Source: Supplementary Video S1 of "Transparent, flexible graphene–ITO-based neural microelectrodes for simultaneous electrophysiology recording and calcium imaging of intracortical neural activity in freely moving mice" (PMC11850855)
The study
The authors make a thin, transparent electrode array (graphene, indium tin oxide and polyimide), glue it over the end of a GRIN lens and implant it on the surface of hippocampal CA1 in male C57BL/6J mice. A head-mounted miniature fluorescence microscope (TINIscope) images through lens and electrodes.

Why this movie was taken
It shows the calcium imaging view with the electrodes in place. Cells express the calcium sensor GCaMP7s from an AAV with the hSyn (neuronal) promoter; it brightens when calcium rises. Single greyscale panel. Numbered orange dashed circles (1–6) are overlays marking the six recording sites, each 20 µm across by design. The paper gives acquisition as 12.5 frames per second in freely moving mice; many file frames are repeats, and playback speed is not stated. No clock or scale bar is visible in the two frames seen. Whether this video is background-subtracted is not stated.

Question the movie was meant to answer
What can be seen of neuronal calcium signals when imaging through the electrode array, at the recording sites and elsewhere in the field?

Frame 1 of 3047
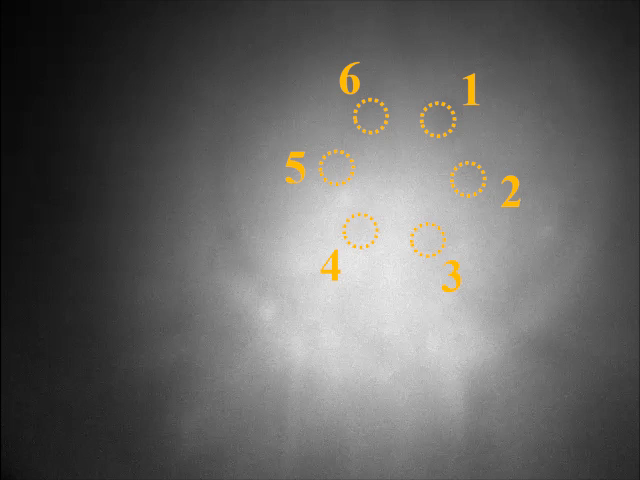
The system is the CA1 field of a mouse hippocampus, where pyramidal neurons pack their cell bodies into a thin layer, with interneurons scattered around them. The hSyn promoter can drive GCaMP7s in both types. When a neuron fires, especially in a burst, voltage-gated channels let calcium into the soma and dendrites; GCaMP7s binds it and brightens quickly, then fades much more slowly as pumps and buffers clear the calcium. The signal is therefore a slow, smoothed report of spiking, whereas the electrodes sense extracellular voltage directly. Each 20 µm site is about as wide as one or two pyramidal somata, so the test is whether transients from individual cells can be seen through and around the array.

At this moment the tissue gives mostly a broad, diffuse glow, probably resting GCaMP7s fluorescence from neuropil and out-of-focus cells, which one-photon imaging cannot reject, together with uneven illumination. A few faint, soma-sized spots stand out, the clearest well outside the ring on the side of site 4; they could be neurons with raised calcium or simply strong expression. No distinct cell is resolved inside any circle. The glow continues through all six, but their interiors are about 2–4% dimmer than the tissue around them, most at site 1, so the electrodes pass most of the light and take a little. One frame cannot separate activity from baseline.

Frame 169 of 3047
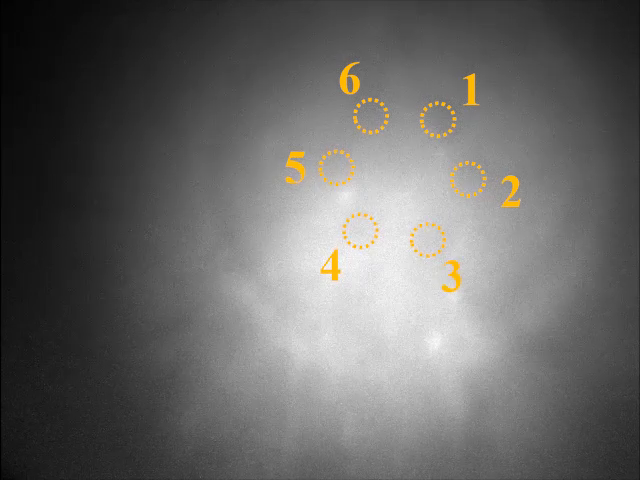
A CA1 neuron has probably just fired a burst: beyond site 3, outside the electrode ring, a compact spot about 10 µm wide, roughly a pyramidal soma, is now bright where only faint mottling showed before. Calcium entering with each spike of a burst adds up faster than pumps clear it, so GCaMP7s brightens sharply above the haze.

Two neurons close to the electrodes were active earlier in this interval. Around frame 79 one lit up between sites 1 and 2, about 20 µm from site 1's centre and 24 µm from site 2's, and then faded gradually, while the cell between sites 4 and 5 also stood out. A sharp rise followed by a slow decline is what a burst and then calcium clearance should look like through GCaMP7s.

The spot outside the ring on the side of site 4 has meanwhile lost most of its contrast. That favours raised calcium over simply strong expression, the question the first note left open. Because one cell dims while others brighten, a uniform lamp or focus change cannot explain it. Such scattered activity fits the sparse firing known for CA1. The broad glow has hardly changed. No transient is clearly resolved inside any circle yet.

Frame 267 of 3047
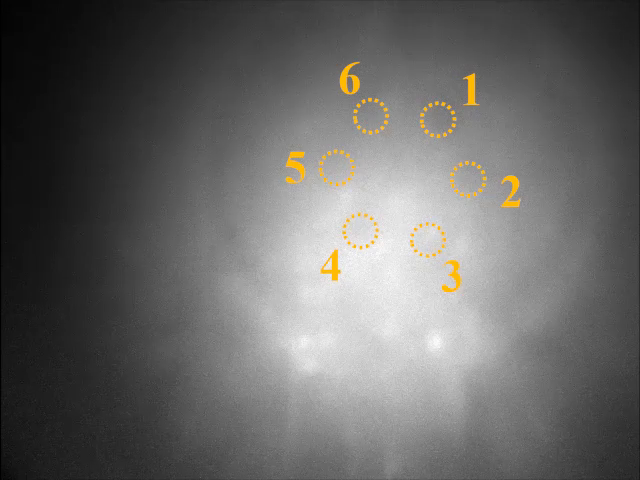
A neuron has fired under electrode site 3, and its transient is seen through the site. From about frame 175 a spot some 9 µm wide, the size of a pyramidal soma, brightened inside the circle about 8 µm from its centre. It peaked near 217–223 about 7% above its surroundings and is now fading slowly. A second neuron just outside the same circle, about 22 µm from its centre, rose with it. These two are near enough for site 3 to sense their spikes, though the movie carries no voltage trace.

Several other cells joined: the neuron beyond site 3, a spot about 50 µm beyond site 4, another midway between them, and two neighbours farther out on site 4's side, which remain visible. Their quick rises, slow declines and staggered peaks are what calcium transients should look like, so a group of CA1 neurons was probably recruited together.

The diffuse glow also rose by about 10% and sank back. It did so across the whole field, including the dim margins far outside the array, and most of the rise took only 12 frames. It may contain neuropil calcium, but a change in light or focus would look much the same, so I do not read it as population firing on its own.

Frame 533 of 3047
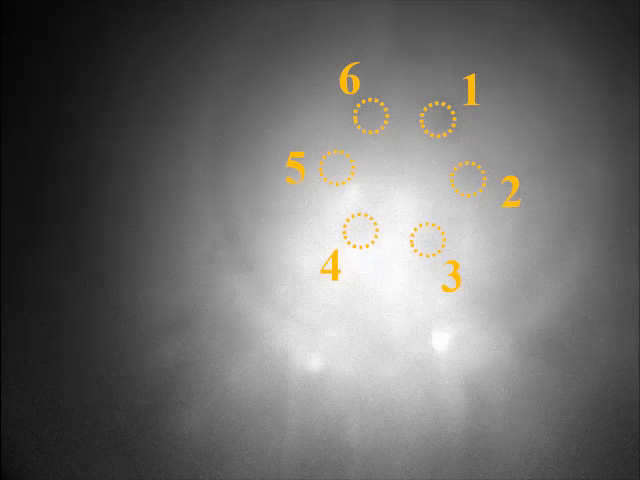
CA1 neurons have taken turns bursting. The cell inside site 3 lost its calcium slowly and fell back to the level of its surroundings by about frame 345, while its neighbour some 22 µm from the site's centre flared again near 379. The neuron beyond site 3 and the pair beyond site 4 first dimmed. A different cell, roughly 15–20 µm closer to site 3, then brightened while the first was nearly lost. As it faded, the first neuron returned at its brightest yet, about 15% above its surroundings, and stayed bright, probably because repeated bursts outpaced calcium removal. Neighbours alternating like this probably receive different inputs.

The diffuse glow stayed low through most of this sequence and has risen by several per cent only in the last few frames. The rise includes the dim margins far outside the array, so these cells' bursts neither required nor produced it. The active cells have also shifted together by about 2 µm relative to the sites, so brain motion, with some change of focus, probably contributes.

One of the pair beyond site 4 and the cell between sites 4 and 5 stand out now. After the fading transient in site 3, no further soma is resolved inside a circle.

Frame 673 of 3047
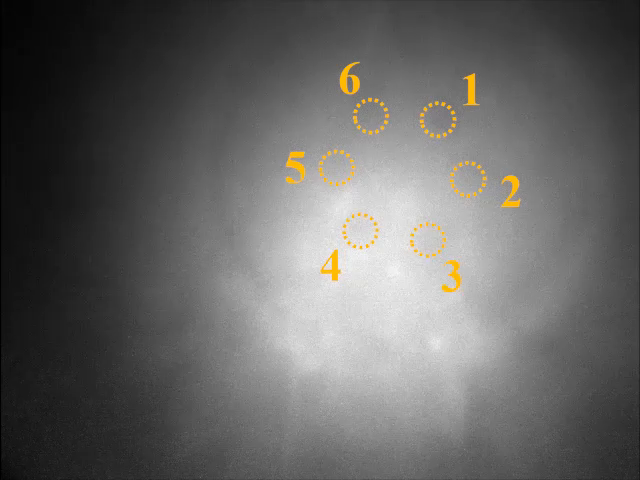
Most of the visible bursts have run down, leaving weaker calcium signals in a few neurons. During this interval a cell about 50 µm outside sites 4 and 5 fired around frame 571 and faded, and a cell about 40 µm beyond site 3 began a long active spell. The neuron beyond site 3 and the cell beyond site 4 were already weakening before the glow peaked, so their bursts did not follow the summed signal.

That glow climbed by nearly a fifth, nearly saturated around sites 3 and 4, and then collapsed to about its starting level. Part of the fall, about 7%, came within six frames, and it affected the far margins of the field as much as the tissue near the array. Resolved neurons take tens of frames to lose half their signal, so calcium clearance does not explain so abrupt and general a drop; a change in light, focus or contact is more likely. The cells also moved back by roughly 1–2 µm.

With the haze lower, a faint soma-sized spot appears between sites 3 and 4, just outside the ring and about 30 µm laterally from each centre. Its spikes might reach either electrode if its depth is favourable. The circles contain no resolved soma in this interval.

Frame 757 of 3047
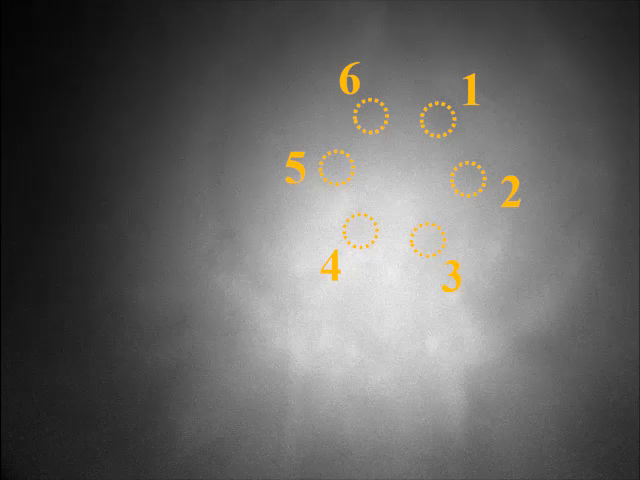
Individual neurons keep their own timing while the whole field brightens and dims around them. The neuron beyond site 3 lost calcium steadily throughout, its contrast falling by about half, without any sign of a new burst as the glow rose. A cell about 40 µm beyond site 3 did the opposite and strengthened, probably with repeated bursts, although haze makes it faint at this moment. A third neuron, about 45 µm from both sites 3 and 2, fired around frame 721 and is now fading. The cell between sites 4 and 5 was visible early and weakened gradually.

The diffuse glow jumped by about 6% within six frames at the start, stayed some 8–9% up, and has returned to its starting level. The dim margins outside the array followed the same course. A shared change in light, focus or optical contact fits this at least as well as a surge of neuronal calcium, and the lack of a matching rise in the brightest neuron gives no support to a population burst.

The neuron beyond site 3 stayed within about 1–2 µm, so sideways brain motion did not cause the change. The faint cell between sites 3 and 4 was swamped by the haze. No soma is resolved inside any circle.

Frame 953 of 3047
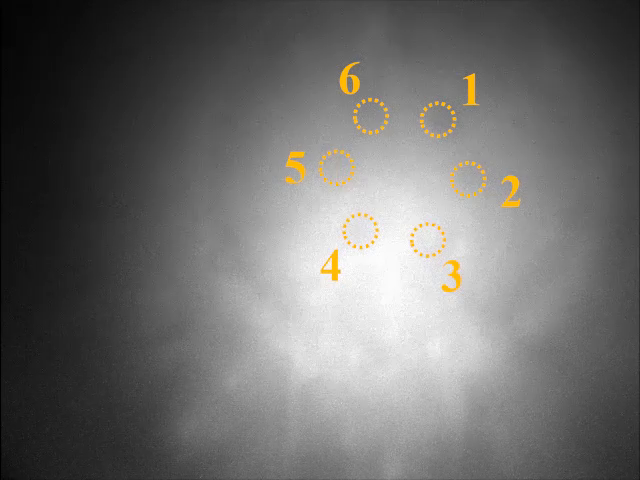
Few neurons stood out during a quiet stretch, but one kept firing: the cell about 40 µm beyond site 3 reached its brightest near frame 787, then faded slowly over more than 100 frames, as expected when bursts become rarer and pumps catch up. The neuron beyond site 3 that dominated earlier faded into the haze as its calcium was cleared, and has now returned only weakly. Farther from the ring, a spot about 125 µm from site 4 has just fired.

Around frame 800 the tissue slid by about 3 µm beneath the array, away from sites 1 and 6, and stayed there, so the brain can settle into a new position relative to the electrodes.

The diffuse glow stayed mostly low apart from a brief rise near 835, and is now up again by about 5–8%. This is a modest change, shared with the margins of the field, and not evidence of a strong population event. The brightest tissue is still between and beyond sites 3 and 4, where it was brightest at rest, so that location says little about who fired.

No soma is clearly resolved inside a circle at this point.

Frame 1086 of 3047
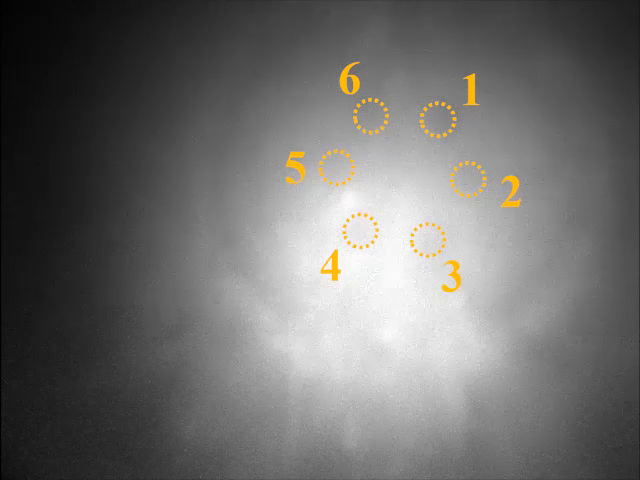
The neuron under site 3 has fired again. Inside that circle a soma-sized spot brightened at the start of this interval, peaked near frame 967 about 3.5% above its surroundings and faded within a few tens of frames. It lies where the earlier transient did, about 8 µm from the centre, so the same cell was probably recruited, more weakly. No other circle held a clear transient.

Other cells then took over. One of the pair beyond site 4 brightened near 973. A cell about 50 µm outside sites 4 and 5 fired around 1057. The cell between sites 4 and 5 emerged then, remained visible as the haze sank, and is now compact and bright; its persistence suggests calcium built up over successive bursts. A further soma-sized spot, about 60 µm from both sites 3 and 4, has just become clear.

The diffuse glow fell, rose and dipped before rising again, by 5–10% each time and in the far margins as well. Different cells were active at similar glow levels, so the glow does not tell us which neurons fired, and lamp or focus changes may account for much of it.

The cell between sites 4 and 5 lies laterally about 18–25 µm from those centres, so its spikes might reach either electrode if its depth is favourable.

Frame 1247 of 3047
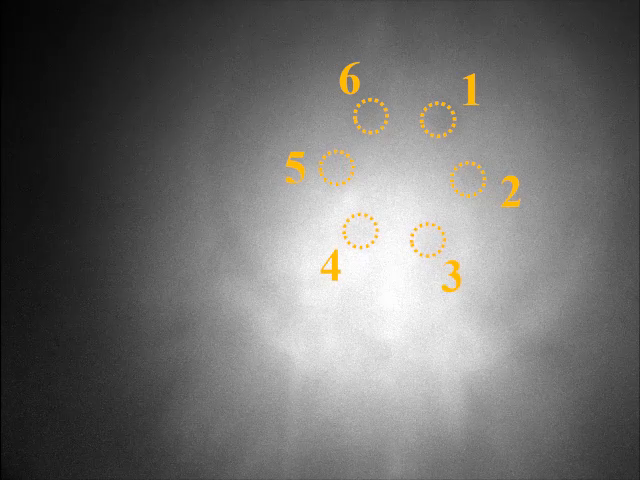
Several neurons carried calcium through this interval at different rates. The soma about 60 µm from sites 3 and 4 was brightest just after the interval began and had largely lost its contrast by about frame 1165. The cell between sites 4 and 5 lasted longer, fading gradually and remaining faintly visible now, so its bursting probably continued or stopped later. Two others rose in turn: a spot far beyond site 4, strongest near 1135, and the cell about 40 µm beyond site 3, strongest near 1171–1201. Shortly before the end, a spot about 50 µm beyond site 4 brightened. These staggered rises and slow declines show cells firing on separate schedules.

The diffuse glow sank, passed through a brief low and has climbed again by about a tenth. The bright area just outside the ring between sites 3 and 4 simply keeps the place where the field is brightest at rest. Because the dim margins climbed as well, there is no reason to assign this rise to a local group of cells; light or focus changes could produce it.

No soma is resolved inside a circle in this interval, and site 1 remains about 4% dimmer than its surroundings, consistent with mild attenuation by the electrode.

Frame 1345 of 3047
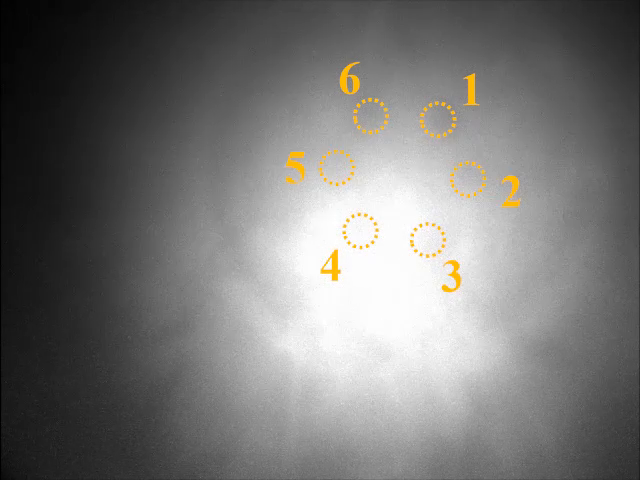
The whole field has brightened twice in quick succession, while only a few neurons can be followed through it. The glow climbed to near saturation outside the ring between sites 3 and 4, lost about 5–7% within six frames near frame 1303, then rebounded until the bright area surrounded both sites. Tissue between sites 1 and 6 rose by about as large a share as the unsaturated central tissue, and the far margins also followed. The centre looks special mainly because it starts brightest and reaches the top of the grey scale first. A change in light, focus or optical contact is therefore a good alternative to shared neural input, and the abrupt drop is quicker than the decay of the resolved neurons' transients.

One resolved cell kept a different rhythm. The soma about 22–25 µm from site 3's centre, on the side away from site 4, emerged with the first rise, was clearest near 1309–1327 as the glow dipped, and is now weaker as the second rise peaks. It matches the cell that flared beside site 3 early in the movie, so the same neuron has probably burst again.

Saturation now hides any somata between sites 3 and 4, and none is resolved inside a circle.

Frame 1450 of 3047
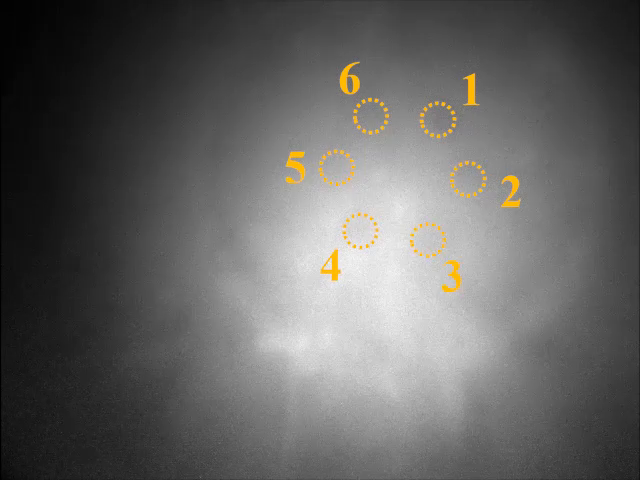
The brain has slipped beneath the array and returned. Around frame 1357 the tissue beyond sites 3 and 4 moved about 4–6 µm away from the ring relative to the fixed electrode sites, held there for some 20 frames, then slid back. Head or body movement is a likely cause in a freely moving mouse. The central glow dropped abruptly as the shift began, so part of its change comes from moving or defocusing the tissue.

A soma-sized spot about 90 µm beyond site 3 stood out during the same displacement and was lost soon afterwards, more quickly than most transients here. It may be a neuron that fired, but motion could have helped bring it into view.

A steadier event followed: from about 1400 a patch some 90 µm beyond site 4 lit up, with neighbouring spots on the ring side joining it. It is some 30 µm long, has outlasted the glow, and is fading only slowly, so several neighbouring cells probably fired.

The field then lost about a tenth of its brightness in some 12 frames, everywhere at once, including the margins. That is too sudden and general for calcium clearance in neurons. No soma is resolved inside a circle, and sites 1 and 3 remain slightly dim inside, consistent with mild attenuation.

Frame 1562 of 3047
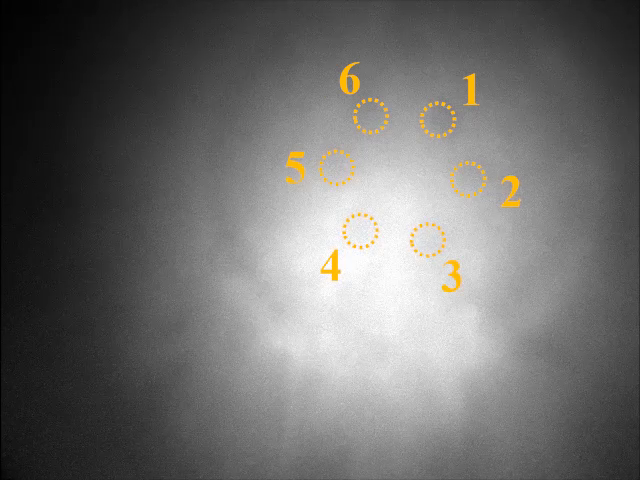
The group of cells beyond site 4 has gone on clearing its calcium while the field brightened around it. It was still bright early in this interval, then faded slowly and did not recover its contrast when the glow sagged, so its cells had probably stopped bursting rather than simply being masked by haze.

The diffuse glow climbed from its low, sagged partway and then rose again by about a tenth, nearing saturation between and beyond sites 3 and 4. Tissue between sites 1 and 6 and the dim margins rose with it, so a change in light or focus could explain the swing as well as renewed input could. During the sag, a soft spot about 40 µm beyond site 4 stood out briefly. A blurred patch roughly 50 µm beyond site 3 has also brightened, perhaps an out-of-focus cell or group.

The faint candidate soma inside the ring between sites 3 and 4 disappeared into the glow and was not clearly recovered during the sag. No soma is resolved inside a circle.

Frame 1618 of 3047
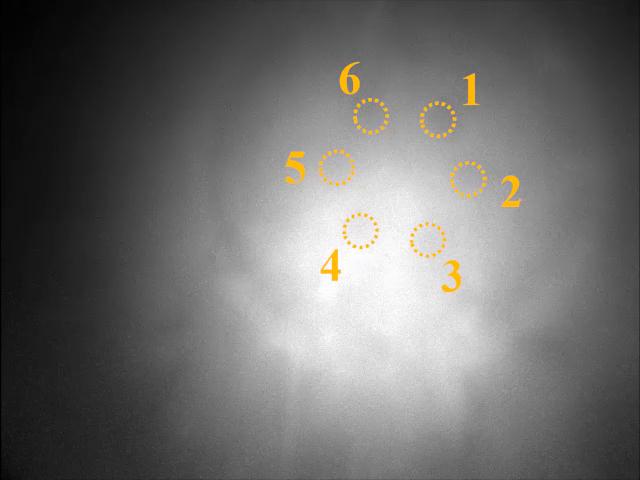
Two cells or groups beyond site 3 stayed visible while the rest of the field dimmed and brightened again. As the haze sank, a patch about 55 µm beyond site 3 stood out most clearly and stayed visible through the low, consistent with lingering calcium after firing. A fainter soma-sized spot about 60 µm from both sites 3 and 4 also emerged and remains barely discernible. It matches the position of a cell seen active several hundred frames ago, so the same neuron may have been recruited again. By contrast, the soft spot about 40 µm beyond site 4 weakened with the glow and has brightened again with the new rise, so it may simply be following the field.

The diffuse glow peaked near saturation, lost about 15% within some 20 frames, then climbed back by about 8–10%. Its steepest step, about 7% in six frames, was shared with the far margins. A loss this rapid and general is hard to explain by calcium clearance, when resolved neurons take tens of frames to lose half their signal, and a light or focus change is more likely. No soma is resolved inside a circle.

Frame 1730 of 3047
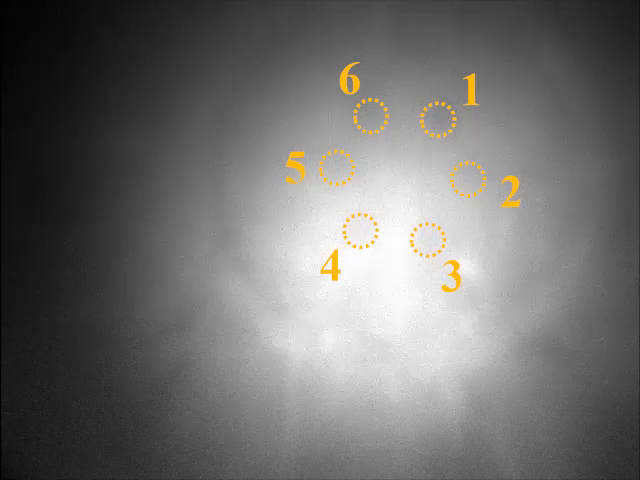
Brain movement and neuronal firing are now mixed, and they can be told apart. Between about frames 1639 and 1675 the tissue jumped back and forth by up to about 9 µm relative to the fixed sites, away from the ring and back. The patch about 65–70 µm beyond site 4 wavered with these shifts, so much of its apparent movement is the brain's, and sudden steps in the central glow came with them.

Three neurons nonetheless show their own transients. A soma-sized spot about 85 µm beyond site 3 rose near the glow's peak and then lost contrast. Another, about 27 µm from sites 5 and 6 and outside both circles, brightened near 1669 and faded. From about 1693 a spot some 30 µm from site 3's centre, away from site 4, became bright and persists as the haze falls. It lies about 15 µm from the neuron seen beside site 3 in earlier waves, which is more than the remaining tissue offset, so it is probably a different neighbour.

The glow was near saturation between and beyond sites 3 and 4 for much of the interval. With motion this large, shared input cannot be read from it. No soma is resolved inside a circle; site 1 remains slightly dim.

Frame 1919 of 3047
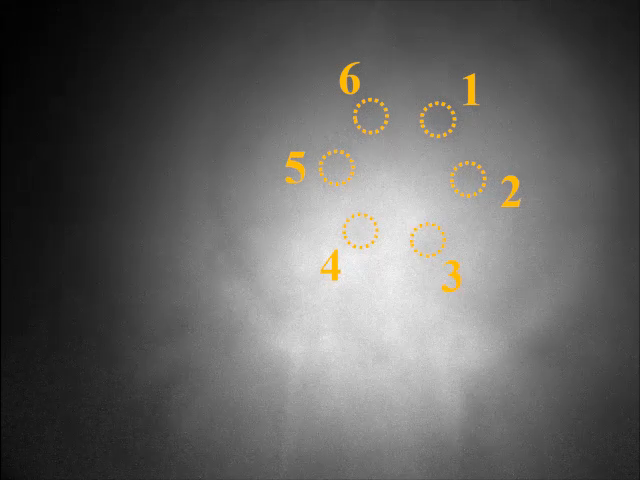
The brain kept slipping beneath the array before it settled. From about frame 1741 to 1795 the tissue beyond sites 3 and 4 was repeatedly displaced, by up to about 6 µm, relative to the fixed sites. The neuron about 30 µm from site 3 moved with it and faded slowly, as expected for calcium clearance after a burst.

Once the tissue was back, a faint, compact, soma-sized spot appeared about 65 µm from both sites 3 and 4 and was soon lost at the far edge of the near-saturated glow. Its position matches a cell seen active twice before, so it is probably the same neuron. The spot about 85 µm beyond site 3, which had fired in the previous interval, brightened again near 1825–1831.

The central glow rose again to near saturation and then sank in steps, ending with no clear soma standing out. The dim margins lost even more of their light than the centre and ended below where the movie began, so falling illumination, focus or bleaching is likely to be part of it, rather than input ending alone. No soma is resolved inside a circle; site 3 looks slightly dim inside, again consistent with mild attenuation.

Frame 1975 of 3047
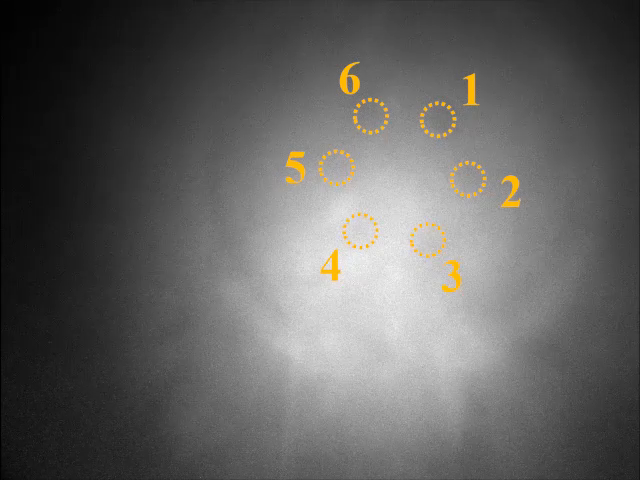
The field ran through another, smaller brightening with almost no resolved neuron standing out. The diffuse glow climbed by about 9% from its low, then sank back to roughly where it began. The dim margins rose as much or more, so the change was general, and a lamp or focus change would look the same as renewed drive to neuropil and out-of-focus cells. The absence of bright cells gives no support to a strong population event. The brightest tissue was again just outside the ring between sites 3 and 4, where the field is brightest at rest.

One weak cellular change appears: a spot about 90 µm beyond site 4, where one of the paired cells lay, brightened slightly near frame 1963 and faded. As the haze fell, a faint patch remained between sites 4 and 5, close to site 4. It may be the cell seen there before, but its contrast is too weak to establish a new burst.

No soma is resolved inside a circle, and site 1 remains slightly dim.

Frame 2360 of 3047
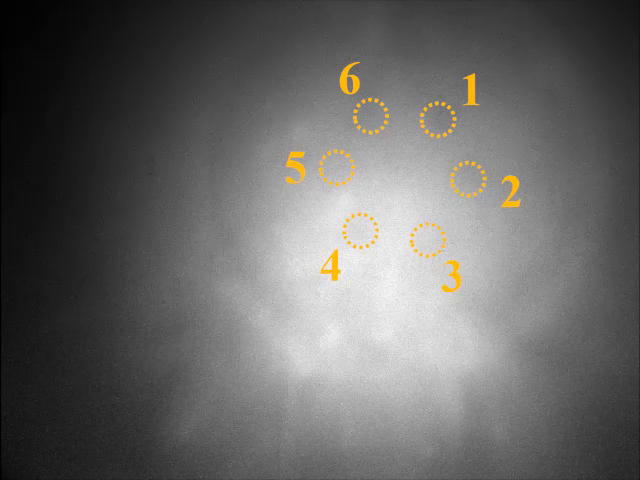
A neuron at the rim of site 6 has become active. From about frame 2035 to 2245 a compact spot brightened about 9 µm from that site's centre, straddling the edge of the circle, and it was strongest near 2161. It is close enough for site 6 to sense its spikes, and it shows that activity is not confined to the tissue beyond sites 3 and 4.

Cells elsewhere burst in sequence. A spot about 100 µm from sites 3 and 4 fired near 2089 and declined gradually over the next hundred frames, and the cell about 40 µm beyond site 3 fired near 2065. One of the paired cells about 90 µm beyond site 4 then strengthened, peaking near 2323. Most recently a compact spot about 60 µm beyond site 4 lit up while that cell was still visible, together with a weaker one about 60 µm from sites 3 and 4 and another about 30 µm outside site 5. Cells visible together at different places are better explained by separate firing than by brain motion.

The diffuse glow stayed low, with small bumps and a rise of a few per cent near 2347. It did not approach saturation, so this sequence did not need a large change in the summed signal. Site 1 remains slightly dim inside.

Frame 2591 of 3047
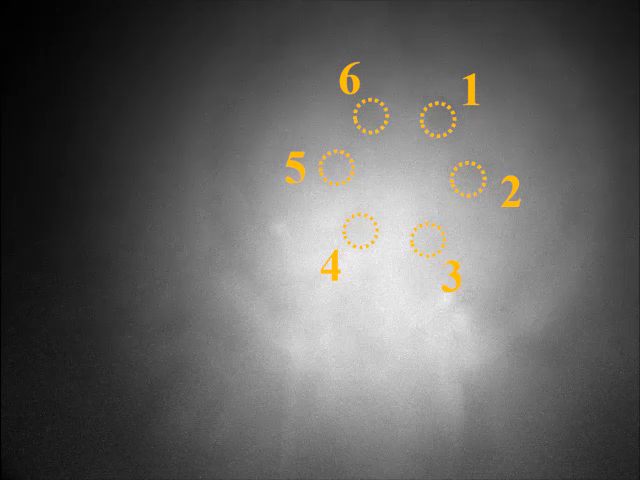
Neurons beside three of the electrodes, and several farther away, have fired while the overall glow stayed flat. The cell at the rim of site 6 brightened again from about frame 2419 and was strongest near 2431–2509. A spot just outside the rim of site 1, about 12 µm from its centre, rose over the same period, peaked near 2485 and faded. These are among the nearest cells to an electrode in the movie. The spot about 30 µm outside site 5 peaked early and then faded.

The cell 60 µm beyond site 4 faded first. A spot about 50 µm outside sites 4 and 5 fired near 2431, sank into the haze and has now returned, probably after a second burst. Near 2527 the neuron beyond site 3 that was brightest early in the movie lit up again, after a long silence, and faded.

Late in the interval a sharp spot about 40 µm from site 3 lit up abruptly, with a softer one some 18 µm farther out. The glow did not rise to match, so a global focus or lamp change does not explain them. These are not the two neighbours that alternated early on, which lie elsewhere. No soma is resolved wholly inside a circle.

